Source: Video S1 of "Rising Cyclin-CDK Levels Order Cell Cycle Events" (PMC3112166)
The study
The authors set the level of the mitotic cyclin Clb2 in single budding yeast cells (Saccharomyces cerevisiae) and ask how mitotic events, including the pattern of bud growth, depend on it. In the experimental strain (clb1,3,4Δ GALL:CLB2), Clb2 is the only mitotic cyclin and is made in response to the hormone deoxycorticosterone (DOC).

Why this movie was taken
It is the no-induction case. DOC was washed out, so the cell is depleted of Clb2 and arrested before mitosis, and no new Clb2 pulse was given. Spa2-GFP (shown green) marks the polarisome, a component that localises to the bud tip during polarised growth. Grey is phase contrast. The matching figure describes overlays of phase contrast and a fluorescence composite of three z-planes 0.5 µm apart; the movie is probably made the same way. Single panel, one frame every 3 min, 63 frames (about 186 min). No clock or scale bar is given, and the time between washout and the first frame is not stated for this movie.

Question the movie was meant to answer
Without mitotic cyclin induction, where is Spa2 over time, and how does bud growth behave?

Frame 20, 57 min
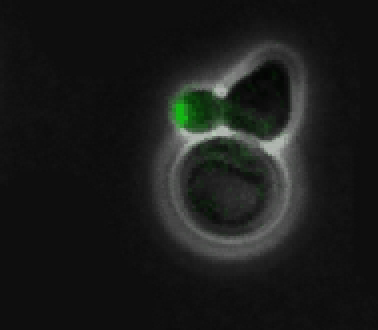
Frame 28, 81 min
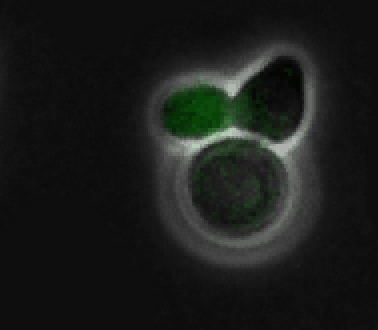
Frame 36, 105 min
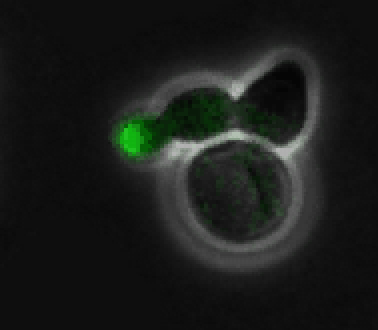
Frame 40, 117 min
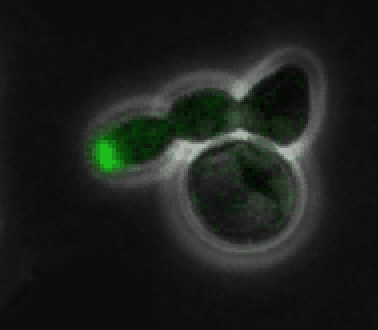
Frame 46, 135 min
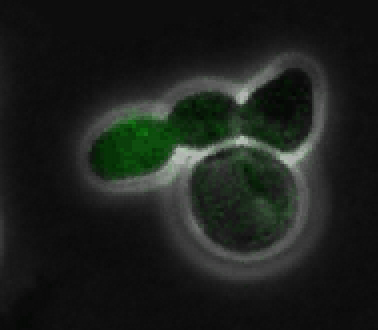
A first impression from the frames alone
Polarity recurs with similar dispersed gaps, while capped phases look slightly longer. Seen: lasting caps first appear at 39, 90 and 147 min and are dispersed by about 69, 126 and 183-186 min. Both measured gaps between full dispersal and the next cap are about 21 min, while the capped phases run roughly 27-30, 30-36 and 36 min. Established: recurrent budding and oscillating G1 transcription occur without B-type cyclins, so recurrence alone is not new. Inference: a fixed refractory phase with a variable 'on' phase would suggest that resetting, not termination, is the timed step. Two gaps at 3 min sampling cannot establish this.

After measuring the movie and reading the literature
Rhythmic bud growth without mitotic cyclin; no timed pause
One yeast cell given no new mitotic cyclin switched growth at a bud tip on and off three times, as its authors already reported, and nothing in the movie or their numbers shows that the pauses are more strictly timed than the growth phases.

The test that would decide this, repeated on and off times within many unpulsed cells, cannot be run here: there is one cell, with three capped episodes and two complete gaps.

A yeast cell given no new mitotic cyclin does not grow steadily at one tip. The polarisome protein Spa2 gathers at a tip, disperses and gathers again, each round adding a bud segment. The reader saw this and suggested that the dispersed interval is a fixed refractory period while the capped phase varies.

The recurrence is real in 3 of 3 episodes: caps at 39-60, 90-117 and 147-180 min (images). By Spa2, the two gaps are nearly equal: 21 and 21 min from full dispersal, or 24-30 and 30 min from last cap to next. Capped phases are 24, 30 and 36 min, but the first ranges from 18 to 30 with the faint frames, and green brightens about tenfold with clipped peaks.

Three measurements go against a fixed gap. Growth of the cell outline, measured in the grey channel without GFP, pauses for about 21 and then about 30 min, at one usable threshold. The authors' own timeline of this cell, read by eye, has the same pauses and growth phases of about 24, 33 and 24 min. And Spa2 is already dispersed for at least the first 30 min, which the reader left out. Across cells, the authors report 40.1 +/- 15.8 min polarised and 39.0 +/- 13.0 min depolarised, relative spreads of 0.39 and 0.33. These are comparable, though n is not given and within-cell variation is not separated.

Two measurements go the other way. The Spa2 gaps do agree, which two random draws would do to within 3 min about 13% of the time. And both gaps are short for the reported distribution: two of 30 min or less would occur about 6% of the time. This cell may be unusually fast.

The other three movies opened carry no Spa2 and were Clb2-pulsed, so repetition is not testable.

What is seen is recurrence and its timing in one cell. The cause is untested: no cyclin reporter is present, and unpulsed cells keep a little Clb2. The ordinary explanation is the authors' own, an independent polarity oscillator that Clb2 normally locks to once per cycle; related transcript oscillations without B-type cyclins are described by Bristow et al.. What is left as new is only whether gaps are more regular within a cell than between cells, and this movie leans against it.

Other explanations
1. Fixed refractory off step, variable on step (the reader's inference); likelihood about 0.05. For: Spa2 gaps 2 of 2 near equal. Against: outline gaps 21 vs 30, Fig 2B 21 vs 30, first off period at least 30 min, similar published spreads. Test needed and not possible: many unpulsed cells.
2. On phases lengthen, by growth or falling residual Clb2; about 0.15, not exclusive of the best explanation. For: Spa2 24, 30, 36 min; the paper says Clb2-CDK appears to decrease the polarised duration; unpulsed cells retain a small Clb2 amount, about 0.06 of peak by eye (Fig 1A). Against: three values (1/6 chance of rising order); Fig 2B 24, 33, 24; no Clb2 readout. My outline could not time phase 3.
3. Scoring and display effects set the apparent durations. For: first on phase 18-30 min and gaps 21-30 min depending on definition; green brightens. Against: abrupt switches. Contributes minutes; cannot create the recurrence.

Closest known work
PMC3112166 (source; opened in passages): nearest. Same cell, same cycles, durations and spread given; what it leaves unsaid is only which phase is more regular within a cell.
PMC4180952 (Bristow et al. 2014; opened in passages): transcript oscillations in clb1-6-deleted cells, with period nearly identical to Cdc20-depleted cells; population data, no Spa2 on/off durations.
Not opened: Haase and Reed 1999, Orlando 2008 and Lu and Cross 2010, listed in the references of PMC4180952; PMC2736871, tried from memory as Orlando 2008, was not available. PMC7308332 seen as a search abstract only: polarisome dispersal, not recurrence.

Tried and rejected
Whole-cell mask: unstable, halo merges with background. GFP-based tip position: rough only, not independent of the cap. Grey-channel outline: useful at threshold 30 for the two pauses; thresholds 40-50 fragment, and the third phase runs into the frame edge. Peak/body ratio <=2.5: unusable in the dim early frames. Fig 2B could not be digitised (figure files not found in sandbox), so values are read by eye, about +/- 2 min. S5 movie not opened (cycling cells, Tub1 and Htb2). My searches found no paper measuring on/off variability of polarity.

